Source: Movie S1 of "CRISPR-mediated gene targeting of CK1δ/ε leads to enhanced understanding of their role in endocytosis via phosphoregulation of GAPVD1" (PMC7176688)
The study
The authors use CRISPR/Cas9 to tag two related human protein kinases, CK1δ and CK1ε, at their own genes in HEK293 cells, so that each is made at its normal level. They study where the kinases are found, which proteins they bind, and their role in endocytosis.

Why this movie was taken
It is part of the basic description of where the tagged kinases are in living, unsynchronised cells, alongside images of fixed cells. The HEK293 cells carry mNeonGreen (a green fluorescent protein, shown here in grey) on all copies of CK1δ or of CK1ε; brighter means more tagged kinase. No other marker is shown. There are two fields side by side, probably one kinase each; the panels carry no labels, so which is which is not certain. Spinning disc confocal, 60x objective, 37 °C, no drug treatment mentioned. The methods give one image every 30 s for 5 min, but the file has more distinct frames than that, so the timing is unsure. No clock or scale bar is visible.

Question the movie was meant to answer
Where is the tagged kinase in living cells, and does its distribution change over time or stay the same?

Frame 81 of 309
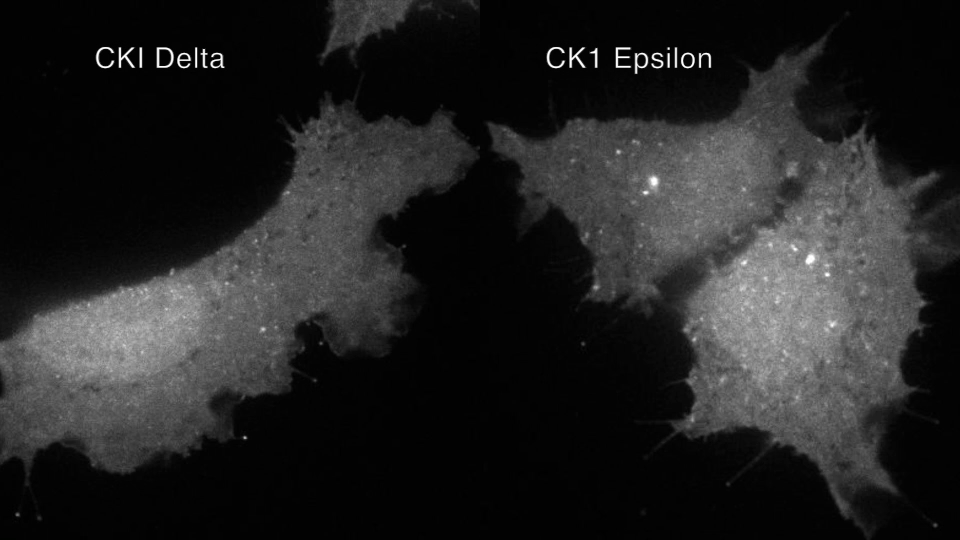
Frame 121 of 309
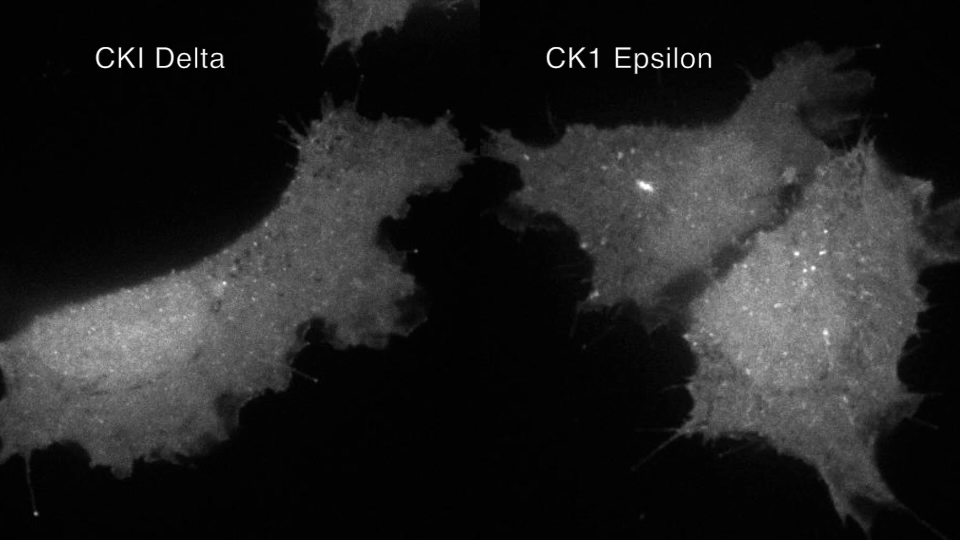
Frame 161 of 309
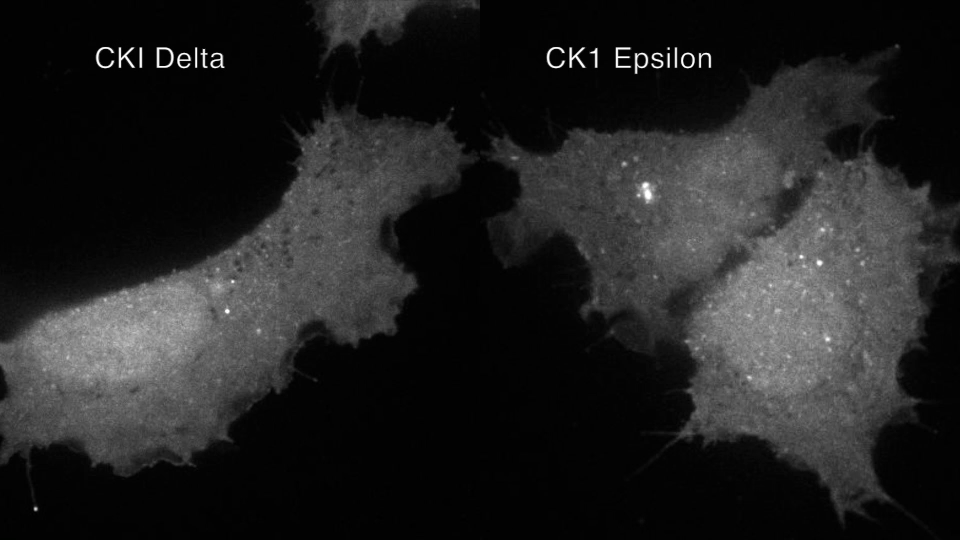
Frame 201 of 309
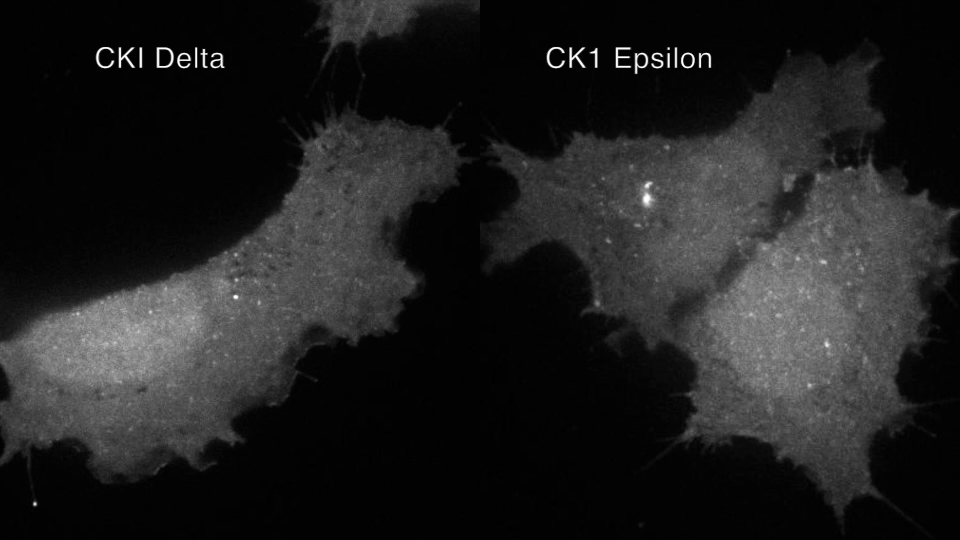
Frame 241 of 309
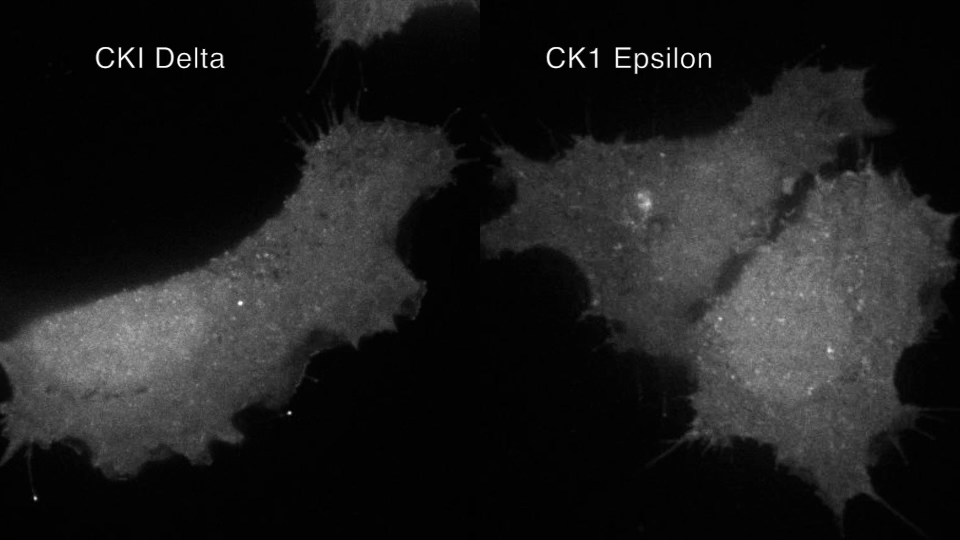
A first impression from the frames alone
Outlying dots appear to converge on the cluster, leaving one dominant body. Seen: at 71-80 several separate dots trail outward from the cluster. From 81 to 168 a small pair stays on that side and its spacing from the cluster seems to shrink; by 185-194 an arm or spot lies against the cluster on the same side. By 265-309 few outlying dots remain and one very bright body dominates. Established knowledge: endosomes, lysosomes and centriolar satellites can be gathered inward by dynein. Inference: feeding of the site by inward transport, which could help explain the late rise in summed signal. Identity across images is not certain at this sampling.

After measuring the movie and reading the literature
Dots near kinase cluster not seen to arrive
Two small dots of the tagged kinase CK1ε drift slightly closer to a bright spot beside the nucleus in one cell, but neither is seen to reach it, and the spot was already a single bright body at the start, so the movie does not show that the dots feed it.

What cannot be tested comes first. The movie has no drug treatment, no z-stack and no centrosome marker, so motor transport, focus loss and the cluster's identity stay unproven. All counts come from one cell.

The upper CK1ε cell has a bright cluster beside the nucleus. It resembles the fixed-cell picture in Figure 1A, where CK1ε forms a lobed group around a γ-tubulin spot, so it is probably pericentrosomal. The first reader proposed that outlying dots converge on it and leave one dominant body.

Part of this is there. Two dots stay on the outer side for over ten images, and their distance to the cluster shrinks, from about 42 to 32 px and 42 to 34 px. Dots on that side become fewer, and the last images show one compact body. The movie holds only 31 distinct images.

The step from approach to arrival is missing. None of the two dots is seen to reach the cluster; both dim and are lost more than 30 px away. This is not proof that they stay out: a faint dot 16 px from the cluster appears one image after the first is lost, and a weak one at 28 px follows the second. Either could be the same dot further in. None of 17-18 automatic tracks ran from beyond 25 px to the core, although planted, brighter dots moving at 1.5-2.5 px per image mostly did. The loosest linking does give an inward majority, 15 of 18; stricter linking does not reach significance.

Nor is one body an end state. The movie opens with one, and the cluster then alternates between one body and several. If arriving dots fed the core, the surroundings should dim as it brightens. In five of the six largest core gains the surroundings brightened as well, and in the sixth they lost far too little. Joint rises and falls fit material entering and leaving one optical section, but that is inferred, and the overall rise of the core remains unexplained. One exchange, at time points 7-8, does look like close-range merging; the image before it shows the reverse.

Dot loss is not specific to this site: the lower cell also loses dots, and cytoplasm dims by over a third. Cell edge and cluster slide the same way as the pair, though more slowly.

The source paper reports mobile puncta and centrosomal kinase, without directed gathering. Inward motion of endosomes and centriolar satellites is known. Feeding of the cluster is not shown here, and not excluded for fast, unseen steps.

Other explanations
1. Net inward (dynein-type) delivery of outlying dots, about 20%. For: A and B approach by 0.4-0.7 px/tp; 15/18 tracks inward at the loosest linking; faint dots at tp19 (16 px) and tp25 (28 px); a fast burst between images would be missed. Against: 0 of 2 arrivals seen, and 5 of 6 large core gains come with a rising ring. 
2. Cell retraction or cluster displacement as the cause of the shrinking spacing, about 40%, compatible with the best explanation. For: cell edge (1.2-1.4 px/tp), cluster (1.5) and pair (1.9-2.0) all move the same way. Against: the pair is faster than both. 
3. Short-range merging and splitting next to the cluster, about 50% for at least one event, compatible. For: tp7-8, two bright dots at 14-20 px go, core/ref 122 to 189, ring/ref 174 to 79; reverse at tp6-7 (238 to 122, 105 to 174). Against: identity unknown; one event each way. 
4. Bleaching or thinning removing faint dots, a likely contributor. For: lower-cell loss and dimming. Against: contrast was already normalised to local cytoplasm, and the bright dot of tp21-23 goes in one interval.

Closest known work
Nearest: PMC7176688 itself (opened): same movie, mobile puncta and centrosomal CK1ε, no direction of motion given. PMC5219025 (opened, passages): review; centriolar satellites move mostly toward the centrosome, in part by dynein; same geometry, but no marker here and no arrival seen. PMC3167862 (opened, passages): dynein drives 85-98% of long inward Rab5-endosome moves, in bursts, at 28 frames/s; sampling here is far too slow. PMC10511057 (opened, passages): recycling endosomes approach, touch and leave early endosomes; similar two-way contacts, different marker. PMC4061085 (opened, passages): punctate perinuclear CK1δ partly overlapping COPI membranes, fixed cells, other isoform. PMC8909099 (opened, passages): review on CK1 and dynein-dependent transport. Left as new: nothing firm; only a small approach of two dots in one cell.

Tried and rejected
First automatic tracking found no long inward track but also missed the planted dots; discarded and redone with brighter dots, which are brighter than the fading A and B, so the control does not cover the faint end. A check printed nothing. The edge measure in a check caught the label text and was replaced. A dark patch was unusable as a landmark, as was a fleck on the glass. The inward bias at 8 px linking (p 0.012) was not relied on because it is absent at 5 and 6 px, but it is reported. Up to 46 saturated pixels, so peak brightness was not used. Low-threshold search for the lost dots found two possible continuations and weakened the first version of this report.

